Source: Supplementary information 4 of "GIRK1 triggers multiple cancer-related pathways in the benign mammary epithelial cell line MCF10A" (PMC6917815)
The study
The authors stably overexpress the potassium channel subunit GIRK1 in two human mammary epithelial cell lines, benign MCF10A and malignant MCF7, and compare them with eGFP-expressing control and wild-type cells in tests of gene expression, membrane potential, motility, wound healing, adhesion and proliferation.

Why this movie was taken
It is one of the representative cell motility recordings, made for each line and each condition. The file has no label; by file order it is probably wild-type MCF10A, but the line and condition are unsure. Single panel, greyscale transmitted-light view of living cells in a culture dish. The coloured marks and lines appear to be the tracked positions and paths of selected cells; the colours do not seem to report any molecule. The methods give 3 images per hour over 3 days for motility recordings; no clock or scale bar is printed.

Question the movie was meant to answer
How do individual cells move over time in this culture, and how far do they travel?

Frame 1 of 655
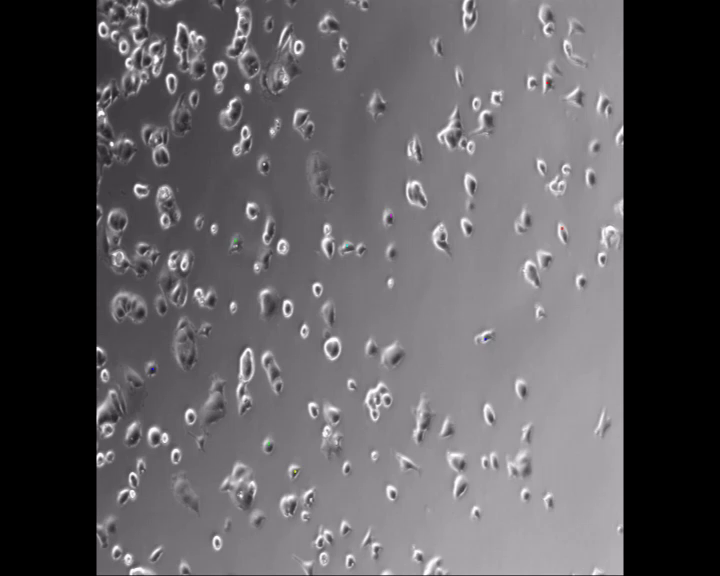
These are human mammary epithelial cells living on a culture dish at low density. File order suggests wild-type MCF10A, but the study's motility recordings fall into two kinds, scattered cells that crawl far and cohesive flat islands that barely travel. The cohesive clusters here resemble the second kind, so malignant MCF7 is probably the better guess. In tissue such cells are held in a sheet by cadherin junctions. Here most have free edges, so each can push out an actin-driven lamellipodium, grip the substrate through integrins, and pull its rear forward by actomyosin contraction. Potassium channels can affect this machinery through membrane potential, cell volume and calcium entry; in earlier MCF-7 work, overexpressed GIRK1a and GIRK1c raised cell velocity (PMC4983040). The condition filmed here is unknown.

At the start the population is only partly spread. Many cells are compact with a bright phase halo, meaning they are thick and perhaps weakly attached, though some could be entering mitosis or dying. Others are flat and low in contrast, and a few are angular or spindle-shaped with tapered ends, which suggests polarity but does not yet show movement. Small clusters already share contacts, especially in the denser upper-left corner, while wide bare substrate separates cells elsewhere. The tracked cells, mostly small and isolated, carry single marks without paths, so their speed and persistence are still unknown.

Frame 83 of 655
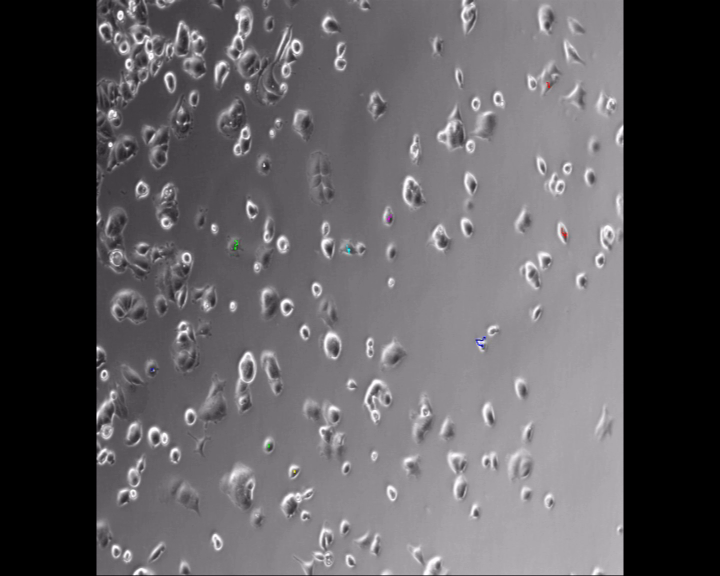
Over this interval the cells remodel their shape and contacts far more than they travel. Most tracked cells have wandered less than a body length: their paths are short, doubled-back tangles, and several remain almost dots. Protrusions are probably forming and retracting without one front staying dominant, or adhesion is holding the cells in place.

Neighbours in contact are tightening into islands. The angular cluster low on the left has become a smooth-edged mound, and a loose pair in the upper middle now forms one compact body, as expected if cadherin junctions and cortical tension draw cells together. A flat patch nearby now shows clearer borders between its cells.

The most mobile tracked cell, isolated on the right, was one elongated body and from about frame 61 is two separate ones. Division is possible, but so is the parting of two attached cells; no rounded mitotic stage is evident. This modest migration fits the cohesive, slow-moving recordings of the study better than its fast crawlers.

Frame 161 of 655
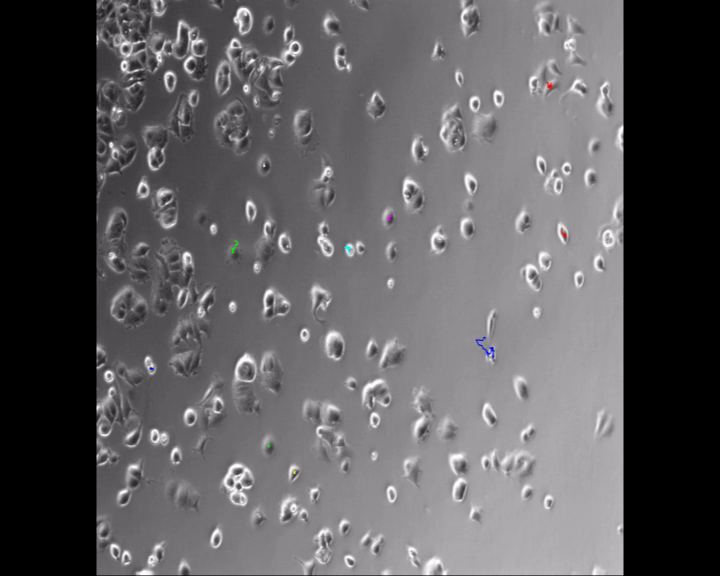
Islands continue to knit together while single cells stay largely in place. In the upper left, a small pair beside a flat island is gradually drawn in until they share one rounded outline, which fits cadherin adhesion and cortical tension. The long curved cells above it have shortened into a compact, angular group.

Other changes are abrupt and come late. A domed island in the lower left breaks up into a cluster of bright, rounded cells, the upper part of the flat four-cell patch balls up with a trailing tail, and the tracked cell at mid-field also rounds. Mitotic rounding, sudden loss of adhesion or early death could each explain this. The tracked cell at the far left now appears as two touching bright bodies, so it has possibly divided.

The isolated pair on the right remains the most mobile, yet its path folds back on itself while the partner stretches into a spindle. Most other tracks barely lengthen, so persistent polarity is still lacking.

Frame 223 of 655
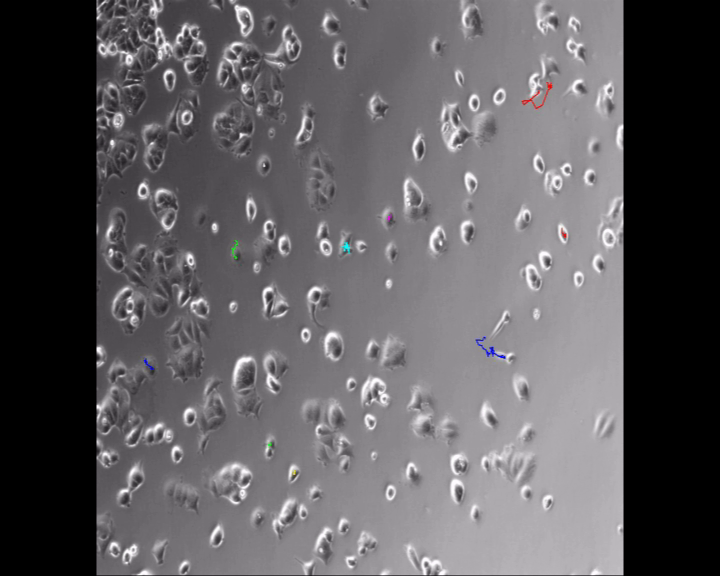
Many of the cells that rounded up earlier now re-attach and spread, so proliferation and island growth shape the culture more than migration does. The lower-left island of bright, rounded cells flattens back into a mound within about 30 frames, and the contracted patch in the upper middle becomes a flat oval island with clear internal borders. This recovery argues against the early death I allowed for, and favours mitotic rounding or reversible loss of adhesion.

The tracked cell in the lower left gives a good candidate for division: it stays flat to frame 209, is a bright sphere by 211, and pinches into two lobes by 223. The lobes still touch, so separation of two daughters is not yet shown. In other cells, integrin adhesions are dismantled at mitotic entry (PMC9106588) and rebuilt afterwards. The far-left tracked pair flattens early and settles beside neighbours; the mid-field tracked cell spreads into an angular shape.

Movement comes in bursts. A cell tracked in the upper-right cluster leaves from about frame 193 and then doubles back, while the isolated right-hand cell advances. Most others barely move.

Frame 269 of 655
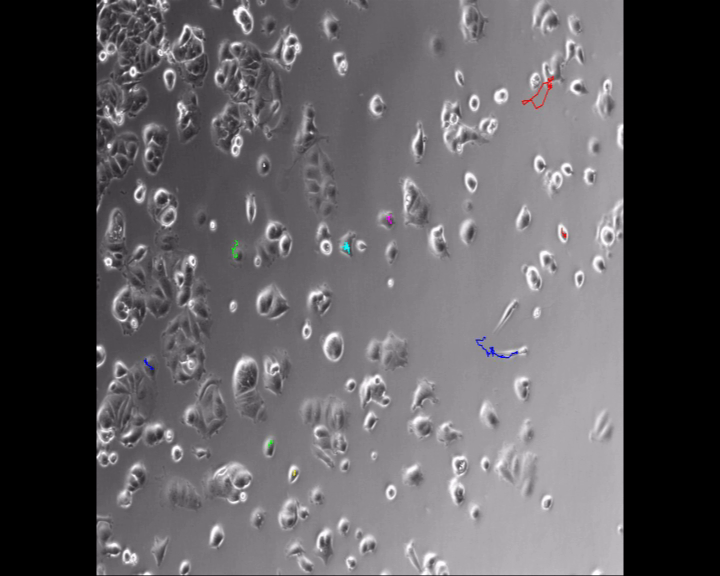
Islands expand by spreading, merging and dividing, while most single cells still hold their ground. In the upper middle, the compact body above the flat oval island gradually spreads, sends out thin processes and meets the island's upper end; new integrin adhesions and actin-driven protrusion probably enable this before cadherin contacts can form. The rounded island to its left also closes the gap to the group above it. At that island's lower edge, one cell is bright and round by frame 251 and is two touching bodies by frame 261, a good case of division within an epithelial group.

Isolated tracked cells divide less cleanly. The magenta-tracked cell is a sphere from frame 229, splits into two lobes by about 243, then closes back into one broad outline by 265. The two lobes of the lower green-tracked cell likewise become one oval by about 229. Either cytokinesis regressed, leaving one probably binucleate cell, or the daughters stay tightly overlapped. Elsewhere, a broad flat cell beside an upper-right-of-centre island contracts into bright bodies, so spreading remains reversible.

The tracked cell in the upper-right cluster completes its return, leaving a looped path with little net displacement. The isolated right-hand cell stretches and advances modestly while its partner stays spindle-shaped, so persistence is rare.

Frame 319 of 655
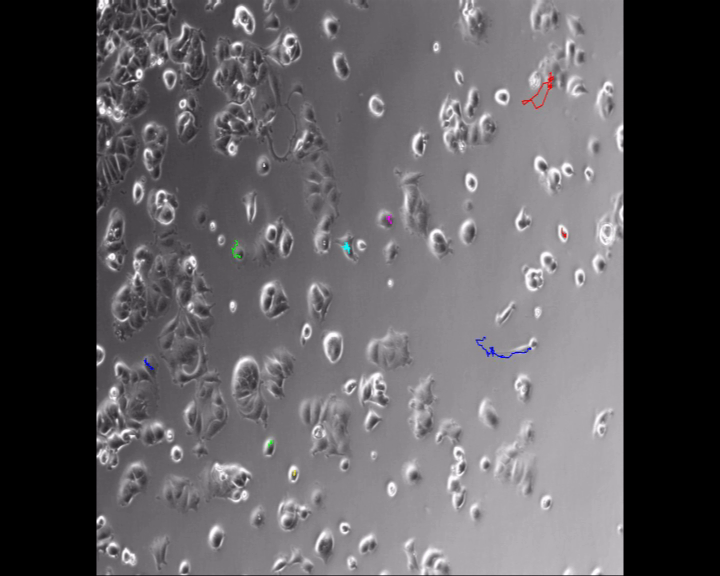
Islands now reach across bare substrate and join through long cell extensions, so contacts spread without much cell-body travel. From the upper-left group a thin curved process grows out by frame 277 and lengthens toward the neighbouring elongated island, reaching it around frames 294–302. A process from the island's upper side then lengthens too, until the thin edges nearly ring a patch of empty dish. Such smooth arcs fit tensioned, actomyosin-rich edges pinned at a few adhesions, though this is inferred from shape. The island's lower end meets the spreading pair beneath it, and in the lower middle a flat patch merges with the cluster below; one bright, round cell there may be in mitosis.

The isolated right-hand cell advances slightly, then bunches its body at the front with a trailing tail, while its spindle partner shortens. Other tracked cells hardly move. By contrast, a small untracked rounded cell passes the green-tracked cell, perhaps crawling with weak adhesion or simply drifting.

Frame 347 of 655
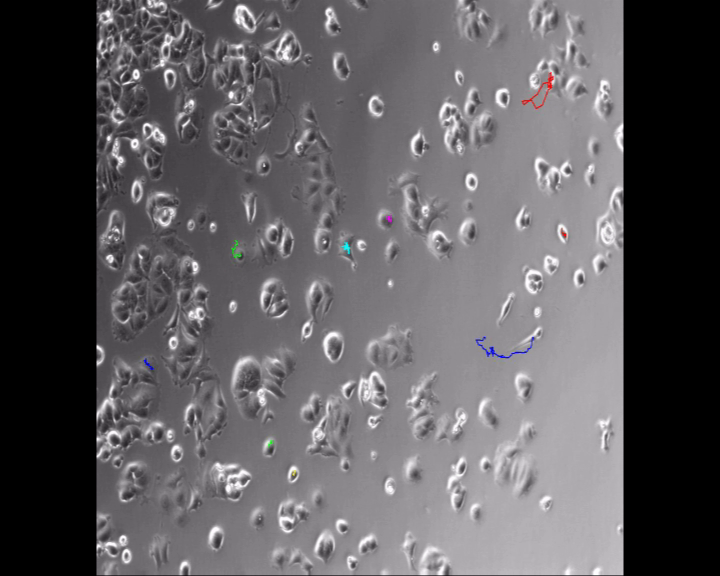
Contacts made by thin extensions prove reversible here, while contacts built by broad spreading advance. The slender bridge between the upper-left islands opens on its left side from about frame 328, leaving a curved process attached mainly to the elongated island. Its adhesions or junction probably failed under tension, qualifying my earlier claim that the islands had joined. From about frame 337 a small, thin patch also leaves the lower edge of the upper-left island and moves across bare dish toward a narrow isolated cell below, perhaps a crawling cell fragment. Meanwhile, the island beside the magenta-tracked cell sends out a fan-shaped lamella and meets the cell below it, consistent with actin-driven spreading. At far left, flat cells fill the gap between a compact island and the group beneath.

In the lower-middle flat patch, the left part rounds into one bright oval by frame 323, is two separate bodies by 329 and lies flat again by 347, a probable division.

The isolated right-hand cell re-elongates and turns, but advances little; its spindle partner lengthens. Other tracks scarcely grow. The small rounded cell continues past the green-tracked cell and touches another rounded cell without sticking, suggesting weak adhesion, though drift remains possible.

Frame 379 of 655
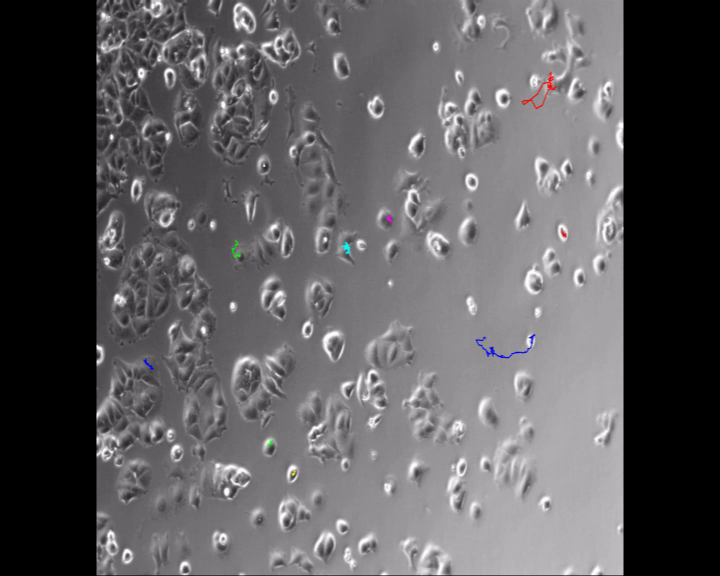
The most mobile cell now loses its polarity, and motility falls with it. The isolated right-hand cell and its spindle partner stay stretched to about frame 358, then shorten into small, bright bodies almost together, and the tracked path barely grows. Released integrin adhesions with actomyosin contraction would do this; mitosis is possible, especially as the partner looks two-lobed, but early death cannot be excluded.

Islands keep spreading. On the left, bright cells at the large island's right edge flatten by frame 363 and join it more continuously, and a cell at its left side brightens by frame 374, perhaps entering mitosis. The oval four-cell island pushes out bright lobes around frame 363, which settle as angular cells.

Above the green-tracked cell, the thin patch shed by the upper-left island reaches the narrow cell by about frame 351 and spreads against its tip like two wings. It then separates, and one angular piece moves away to the side while another moves toward a nearby compact cell. Their small size and lack of a thick cell body suggest motile fragments, in which actin can still drive crawling, though whole thin cells are possible. The narrow cell itself keeps its shape. The failed bridge ends as a slender free spindle, so my "process" may have been a stretched cell.

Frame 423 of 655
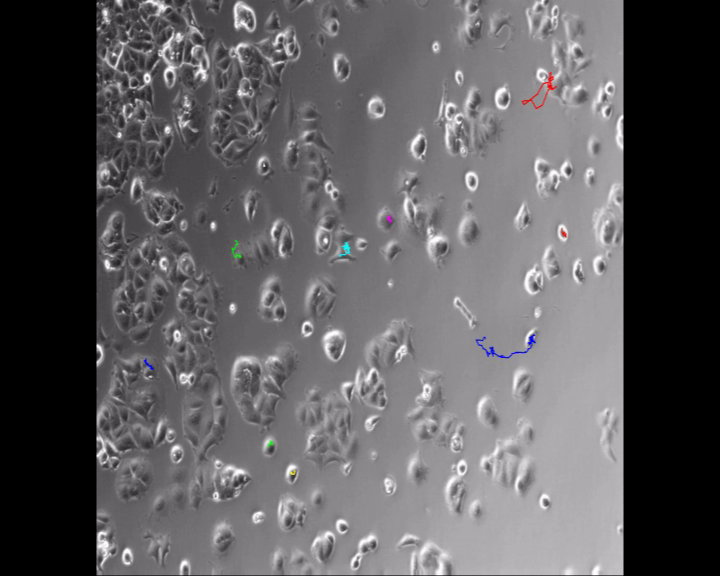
Cells that had contracted now spread again, and division keeps adding cells, while tracked cells still travel little. The spindle partner of the isolated right-hand cell lengthens from about frame 394 into a dumbbell with two bright ends and a thin shaft. This argues against early death; it may be one bipolar cell or two daughters pulling apart. The tracked cell stays compact, adding only a small tangle to its path.

Two neighbouring edge cells of the elongated upper-middle island divide one after the other. The first rounds by frame 401, is two bodies by 411 and is already flat by 419. The cell just below it rounds by 411 and becomes two touching bodies by 419-423. Mitotic rounding loosens each cell's grip while the island stays in place, and the first pair shows how quickly daughters can re-spread.

The bright lower-middle bodies flatten by frame 394 and spread into a broader, angular-edged island, probably by rebuilding integrin adhesions and lamellipodia. The domed island left of there joins its neighbours. The cyan-tracked cell opens a broad, concave-edged lamella, but its centre hardly moves: spreading without sustained polarity.

The angular piece above the green-tracked cell shrinks and appears as two small bodies, making a fragment more likely.

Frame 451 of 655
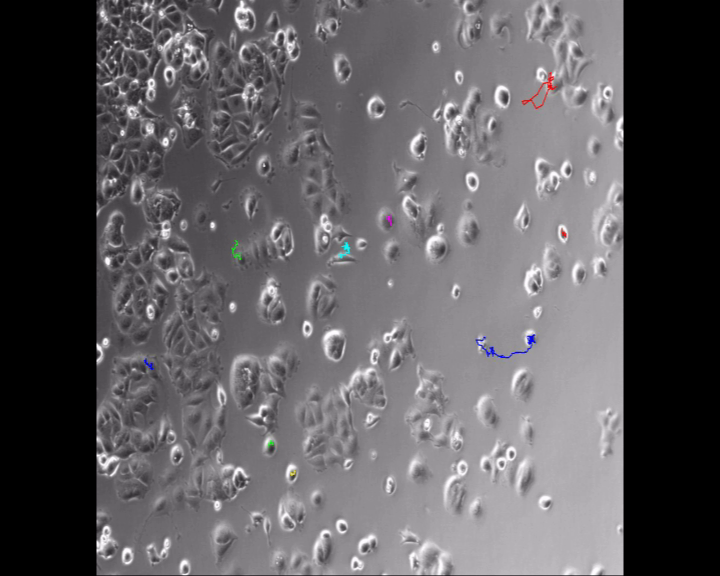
Cell division and re-spreading continue to build the islands, while tracked cells add almost no distance. In the elongated upper-middle island, the two touching bodies I read as daughters flatten from frame 428 and fit between their neighbours with clear borders. At the island's lower end another cell is round by 441 and two bodies by 451. In the lower-right island two neighbouring flat cells become separate spheres by 447, and two cells in the island near mid-field round at the same time and look two-lobed by 451. The rest of each island stays flat, so this is probably clustered mitotic rounding, not loss of grip by whole islands.

The cyan-tracked body, spread as one sheet until about 427, pulls apart into an upper and a lower angular cell by 433, with no rounding first. It may have held two daughters of its earlier rounding; in other cells, incompletely divided daughters can be split later by pulling in opposite directions (PMC9791049).

The dumbbell partner of the isolated right-hand cell loses its thin shaft by about frame 428, leaving two compact bodies that move further apart. This favours two separating cells. The tracked cell merely enlarges its tangle.

On the left, flat cells with angular borders spread into a more continuous sheet. The group in the upper right-centre extends a long, thin process onto bare dish by frame 442, without moving as a whole.

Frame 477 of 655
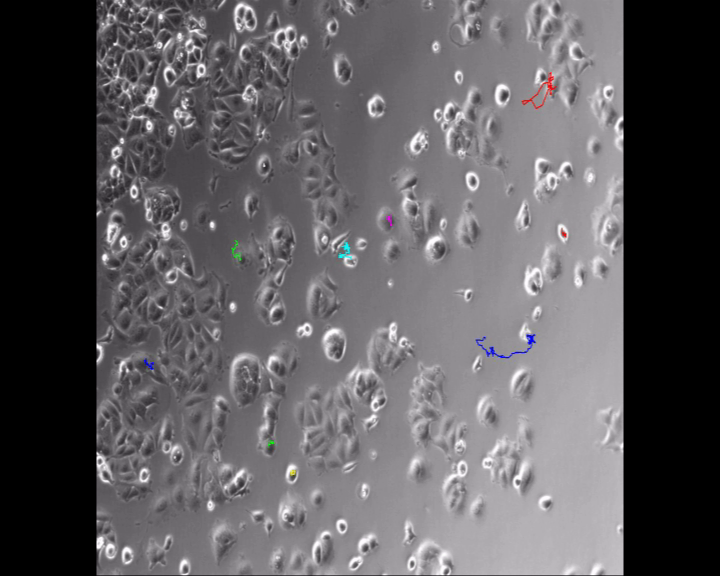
The islands gain cells through complete rounds of rounding, division and re-attachment. In the elongated upper-middle island, an edge cell rounds by frame 455, is two touching bodies by 460, and has largely flattened into the layer by 468. In the lower-right island both rounded cells split, giving four small bodies by 455 that lie flat by about 463; the near-mid-field pairs flatten by 459. These islands were therefore dividing, not detaching. A ridged, fan-shaped cell beside the upper green-tracked cell pulls in to one bright sphere by frame 460, stays round until 473, then fans out again by 477. It may have passed through mitosis, but no daughters are clear, so temporary de-adhesion remains possible.

Above the lower green-tracked cell, bright bodies flatten into a column joining it to the island above, probably by rebuilding integrin and cadherin contacts.

The cyan-tracked cell draws in its lamella and is itself bright and round by 477, while its upper partner narrows. The long process in the upper right-centre withdraws into a small round body by about 459, but a different cell, on the opposite side of the cluster, sends out a new process from about 461. Tracked paths barely lengthen, so shape turnover still outweighs migration.

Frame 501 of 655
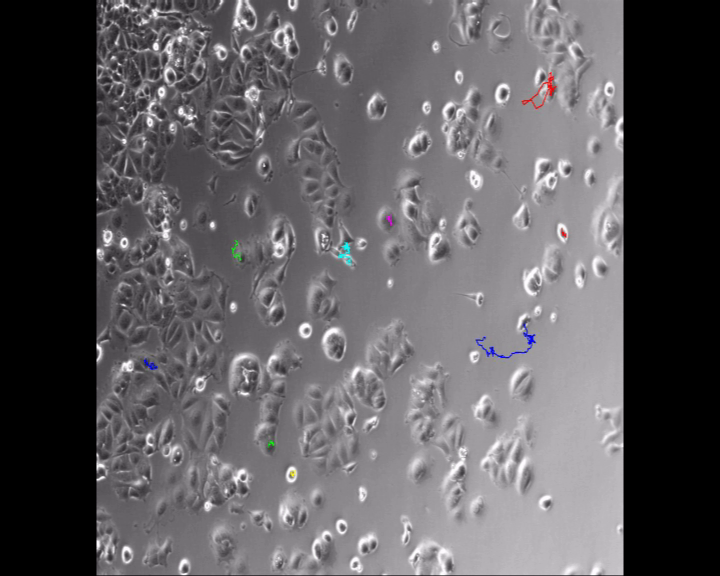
The islands keep closing gaps by spreading, while the cyan-tracked cell completes a division. It and its upper partner are both spheres by about frame 483; the partner becomes two-lobed by 487-493, and the tracked cell elongates into two spindle-shaped bodies lying end to end by 501. The track follows the outer one, so it now belongs to a daughter.

At left, the domed island beside the dense sheet loses its smooth outline by about frame 489 and settles toward its neighbours, as if renewed adhesion were relaxing its cortical tension. The island beside the upper green-tracked cell extends a curved, stretched edge to the island below. Within it, a cell becomes bright and lobed by frame 493, perhaps in division, though daughters have not flattened.

A cell just beside the cyan-tracked one turns bright and granular; blebbing or early death is possible. In the dense sheet, borders converge on a point by frame 489, a rosette that in other epithelia can follow cell extrusion; no extrusion is clear here.

The isolated right-hand cell moves away from its tangle from about frame 493. The newer process of the upper right-centre cluster grows until its tip reaches a single cell by about 497.

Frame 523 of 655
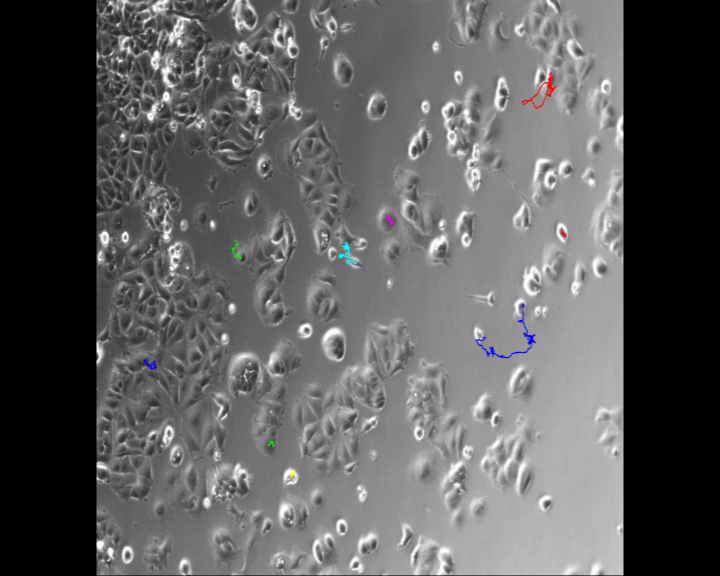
The islands keep exchanging cells between a flat, gripped state and a rounded one, while only one tracked cell makes clear headway. In the island beside the upper green-tracked cell, the bright lobed cell flattens by about frame 508-512 and its neighbourhood smooths out. This fits the division I suggested, though two daughters cannot be followed separately.

Compact isolated cells, unchanged for most of the recording, now split internally. The oval cell below the upper right-centre cluster is two-lobed by about 501, and another above the cluster shows two halves by 515. The yellow-tracked cell, spherical at 501, is lobed by 511. In all three the lobes stay close together, so these look like divisions whose daughters remain together, or incomplete ones. The cluster itself breaks into rounded cells.

At the edge between the upper-left group and the elongated island, a small cell spreads into a pointed form by frame 512, rounds brightly by 516, and looks two-lobed by 523. The fine strand reaching toward the detached cell above is gone by then, probably because its anchoring adhesions released. Division is possible, as is simple retraction. Bright, lumpy bodies also build up on the left below the granular mound from about 519.

In the lower middle, islands flatten and show sharper borders. The isolated right-hand cell continues its fairly straight advance, by more than a body length.

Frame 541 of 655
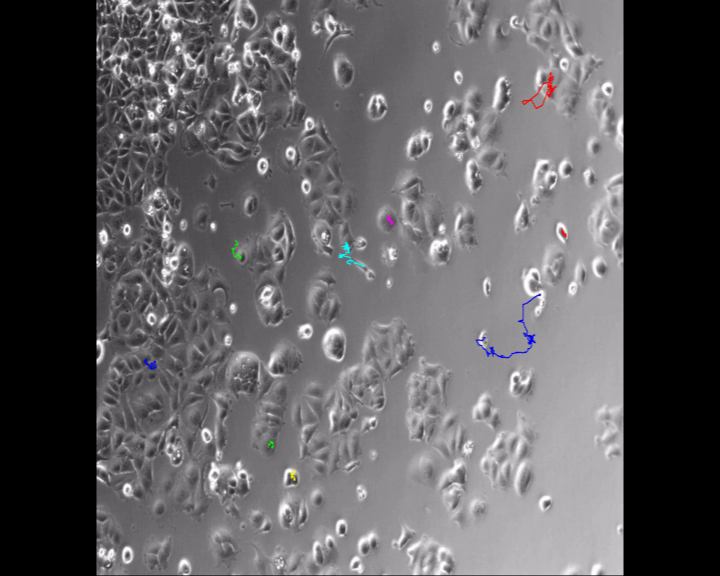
Cells at island margins round up while others re-spread and mend contacts, and two tracked cells make clear headway. The small two-lobed cell between the upper-left group and the elongated island flattens by frame 529, and narrow cells there bridge the two. Re-spreading argues against simple retraction, though two daughters cannot be followed.

Along the elongated island's left edge, a flat cell draws in by 532 and is bright and round by 538. By 541 a second left-edge cell, one at the island's upper end and a compact isolated cell in the gap beside the island are also bright and round. Such closely timed rounding fits mitotic entry, and the isolated cell shows it is not confined to the island's margin, but no daughters are visible yet. The cell below the magenta-tracked one also contracts, turning granular by 541, so blebbing or death is possible.

The long process from the upper right-centre cluster is lost by 538, probably through failed adhesion. The cyan-tracked cell pulls away from its neighbours, trailing a thin rear, while the isolated right-hand cell turns and meets a bright cluster by about 532, then nearly stops, perhaps held by new cadherin contacts.

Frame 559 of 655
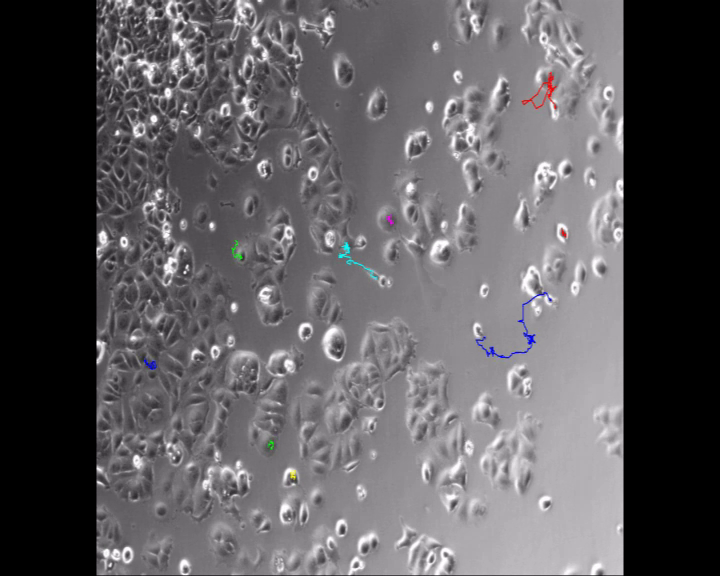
Cells in and beside the elongated island's left margin pass through mitosis almost in step. The two left-edge cells and the isolated cell in the gap each appear as paired bodies by frames 544-547. The lower edge pair flattens by 553 into two neighbouring cells, so its daughters probably rebuild integrin adhesions quickly. The upper edge pair stays compact, two halves side by side. The isolated cell's two bodies collapse into one bright, lumpy mass by 551, so its division may have failed. Another margin cell is round by 556.

Above them, flat cells spread across the gap to the upper-left group behind a smooth concave edge. This broad junction may prove sturdier than the earlier slender bridge, perhaps with a shared actomyosin cable along the edge.

The granular cell below the magenta-tracked one smooths and re-spreads, so death now looks unlikely; a cell beside it extends a broad, thin lamella.

The cyan-tracked daughter gathers pace, advancing about one and a half rounded-cell diameters, and ends beside a second bright body. The upper-right tracked cell moves off late, while the formerly isolated right-hand cell edges around the cluster it met, so contact slowed it without fully holding it.

